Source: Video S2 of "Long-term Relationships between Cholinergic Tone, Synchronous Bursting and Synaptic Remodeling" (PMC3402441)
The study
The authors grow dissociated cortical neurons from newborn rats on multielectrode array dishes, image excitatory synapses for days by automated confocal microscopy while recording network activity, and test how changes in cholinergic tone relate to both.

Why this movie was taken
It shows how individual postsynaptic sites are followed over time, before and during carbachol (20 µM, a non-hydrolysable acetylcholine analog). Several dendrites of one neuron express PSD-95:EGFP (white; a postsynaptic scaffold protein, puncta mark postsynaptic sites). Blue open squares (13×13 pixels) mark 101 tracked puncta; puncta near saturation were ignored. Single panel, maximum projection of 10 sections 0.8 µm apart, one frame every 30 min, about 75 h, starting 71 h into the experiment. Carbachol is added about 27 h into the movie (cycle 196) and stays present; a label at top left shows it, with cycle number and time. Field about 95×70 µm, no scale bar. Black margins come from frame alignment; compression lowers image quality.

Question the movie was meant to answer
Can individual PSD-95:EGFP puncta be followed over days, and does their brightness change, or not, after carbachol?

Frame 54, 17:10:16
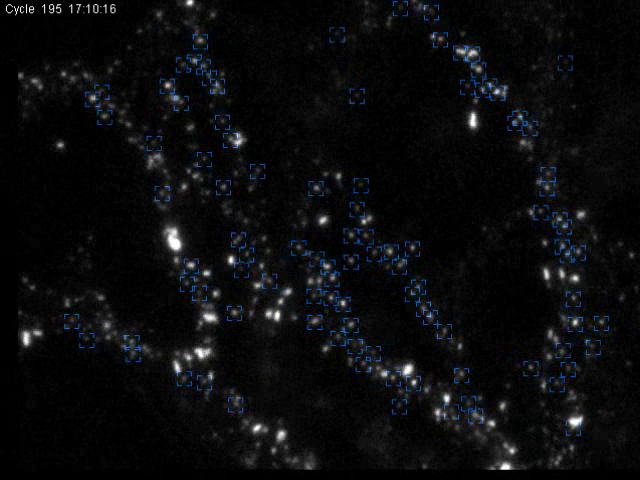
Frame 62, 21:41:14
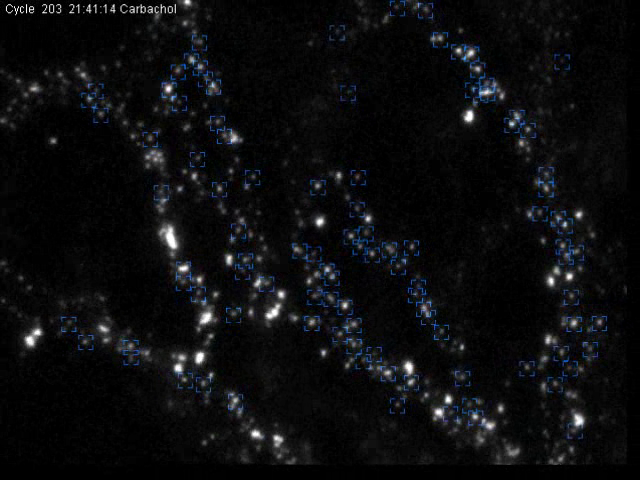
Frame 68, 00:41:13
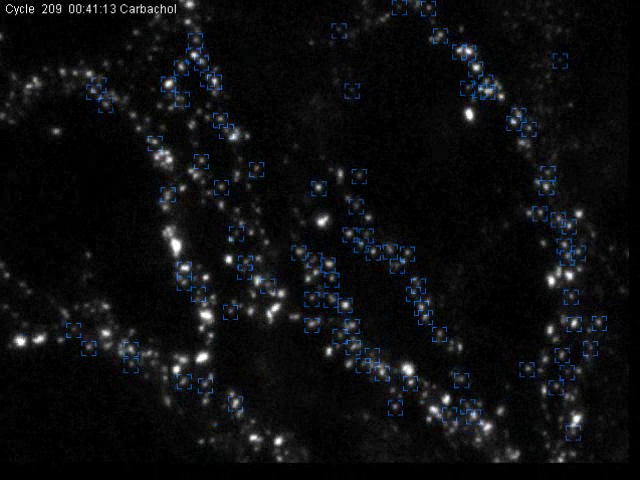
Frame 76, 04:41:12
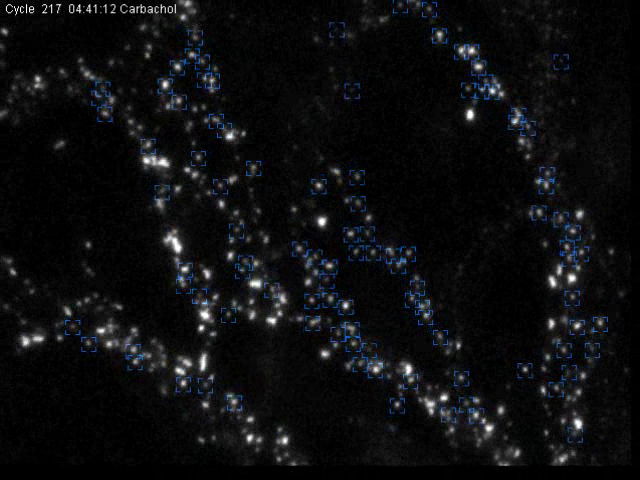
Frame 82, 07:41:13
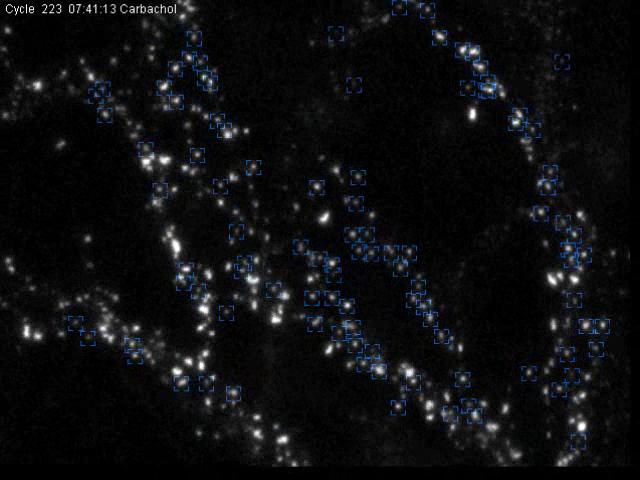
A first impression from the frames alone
The largest scaffold deposit shrinks while its small neighbours gain, so sizes appear to even out. Seen: before drug one body dominates the left dendrite, reaching nearly 6 µm with its satellite near frame 35 and still thick at frames 47-55. From about frame 60 to 82 it falls back to a small bright spot with beads, while faint puncta beside it and on the lower-left dendrite become distinct. By frames 94-149 several neighbours rival it. Known: synaptic PSD-95 exchanges over hours, and large sites tend to regress toward the mean. Inference: carbachol may narrow relative size differences, or the dismantled giant may supply scaffold locally, rather than every site being scaled by one factor. The body had already changed repeatedly before drug, and saturation hides its true peak.

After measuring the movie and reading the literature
One giant synaptic cluster shrinks after carbachol
After carbachol the largest blob of scaffold protein in this one neuron shrank while small neighbours brightened; other large blobs shrank about as often in some drug-free windows, and small sites gained across the whole field, so ordinary turnover is likely but a drug effect on this one giant is not excluded.

What is missing comes first: there is one giant, one field, no vehicle control, and an 8-bit display that clips the brightest sites. Cause and mechanism are therefore untested.

What is seen is as the first reader described. On the unannotated copy of the same recording the giant's bright area rises from 2.9 to 5.2 µm² during drug-free baseline, then falls to about 2.3 µm², with half-loss about 6 h after carbachol. The dendrite just above gains 2.4-fold and the lower-left one 2.2-fold. Constant punctum width excludes focus, and a brightening field excludes bleaching.

Is the shrinkage due to the drug? My first control used fixed masks and failed: it misread the moving giant as shrinking when it grew. Tracking components instead recovers that growth. Over 18 h, 8-10 of 11-12 large bodies shrank in early-baseline windows, against 9 of 11-12 across drug, so there is no excess. Over 9 h, however, late-baseline bodies were stable (4-5 of 10-12 shrank), and across drug 6-8 of 11-12 shrank. The giant itself grew in 20 of 20 baseline windows and shrank in 9 of 9 drug windows, all overlapping and all from one body. Ordinary reversion is the likelier reading, but a drug effect on this giant survives at about one in five.

Ordinary sites behave as published. Among 182 tracked puncta, the first nine hours of drug add about 675-775 units in each of five size bins, while the largest, clipped bin falls as it did before drug. Fig 5C, D and F and the text report size-independent gain and reject multiplicative scaling. Evening-out depends on the measure: CV falls from 0.93 to 0.69, log spread and the 90/10 ratio do not, and the published absolute distributions broaden.

Local supply is weak. About 26k units are visibly lost, against about 247k gained within 4.5-25 µm and 153k further away, and gain is not greatest beside the giant. A weak distance trend, similar timing and clipping leave room for a small contribution.

The nearest known result is from the same laboratory: particularly large PSDs appear with synchronous bursting and are often transient. Here burstiness fell from 0.9 to 0.4 as the giant began to decline (Fig 3E), but its growth had already flattened, and partial recovery of bursting did not rebuild it. Fig 7 shows no strong link between burstiness and remodeling in tracked sites. The paper excluded sites like the giant.

Verdict: observation confirmed; size-independent gain already published; local transfer and a regulated equaliser not supported; drug-triggered decline of this one giant unresolved.

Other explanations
A. Local supply: the giant feeds its neighbours. About 5% as main source. Decisive test (photoactivation) not possible here. For: similar timing (half-change frame 67 versus 61-68); gain falls weakly with distance (rho -0.24, p 0.001, tiles not independent); after drug the giant and the dendrite just above are anticorrelated (r -0.64), as two opposite trends would be; before drug just below gives r -0.69. Against: visible loss about 26k units versus about 247k gained at 4.5-25 µm and about 153k further away; gain is larger at 10-17 than at 4.5-10 µm; the just-above dendrite shows no baseline coupling (r -0.03). Clipping could hide part of the loss.

B. Carbachol, or the loss of bursting, ended this giant's growth. About 20%. For: the giant grew in 20/20 baseline windows and shrank in 9/9 drug windows; late-baseline large bodies were stable; burstiness in this experiment was about 0.9, then 0.4 at 98 h (Fig 3E). From frame 73 no body exceeds 3.5 µm². Against: n=1 giant; early-baseline bodies shrank as often as across drug; growth had already flattened from about frame 30; bursting partly recovered (0.5-0.8 from about 112 h) without regrowth; Fig 7 finds no strong link between burstiness and remodeling measures.

C. A regulated equaliser of relative sizes. About 5-10%. For: CV 0.93 -> 0.69, Gini 0.43 -> 0.37, top-5% share 0.205 -> 0.148. Against: log-SD 0.74 -> 0.73 and p90/p10 7.0 -> about 7 unchanged; a constant addition and display clipping both lower CV.

D. Focus, bleaching or display change: <3%, constant width and rising field.

E. Several packed PSDs separating: possible alongside the others; components above threshold go from 2-3 to 5-7; not resolvable here.

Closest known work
PMC2693930 (Minerbi 2009, opened) is nearest for the giant: same system; large PSD-95 puncta tend to shrink and small to grow in active networks; particularly large PSDs appear with highly synchronous activity (Fig S6), and their enlargement is 'in many cases' transient (Fig S7; legends/text read, images not seen). Differs: no carbachol.

PMC3402441 (source, opened): same recording; size-independent additive gain already reported. Differs: saturated giants excluded.

PMC4183425 (opened): additive plus multiplicative model of synapse size dynamics, citing the carbachol data; single giants not found in the passages read.

PMC3240568, PMC3409177, PMC5546711: titles/abstracts only, leads.

What is left as new: one giant whose growth turned to shrinkage within about 6 h of carbachol. n=1, cause untested.

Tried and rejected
Fixed-mask following of large bodies: replaced, because moving bodies read as shrinking and the giant's known growth was missed. Component tracking: passes that check; result mixed (no excess versus early baseline, excess versus late baseline). Local transfer: regional sums, distance tiles, timing; gains far exceed visible loss. Steeper size dependence after drug: not seen. Focus change: width constant. Pure spreading of the giant: fixed-ROI signal dips 25%, though clipping limits this. Evening-out: depends on the measure (CV and Gini fall; log-SD and p90/p10 do not).

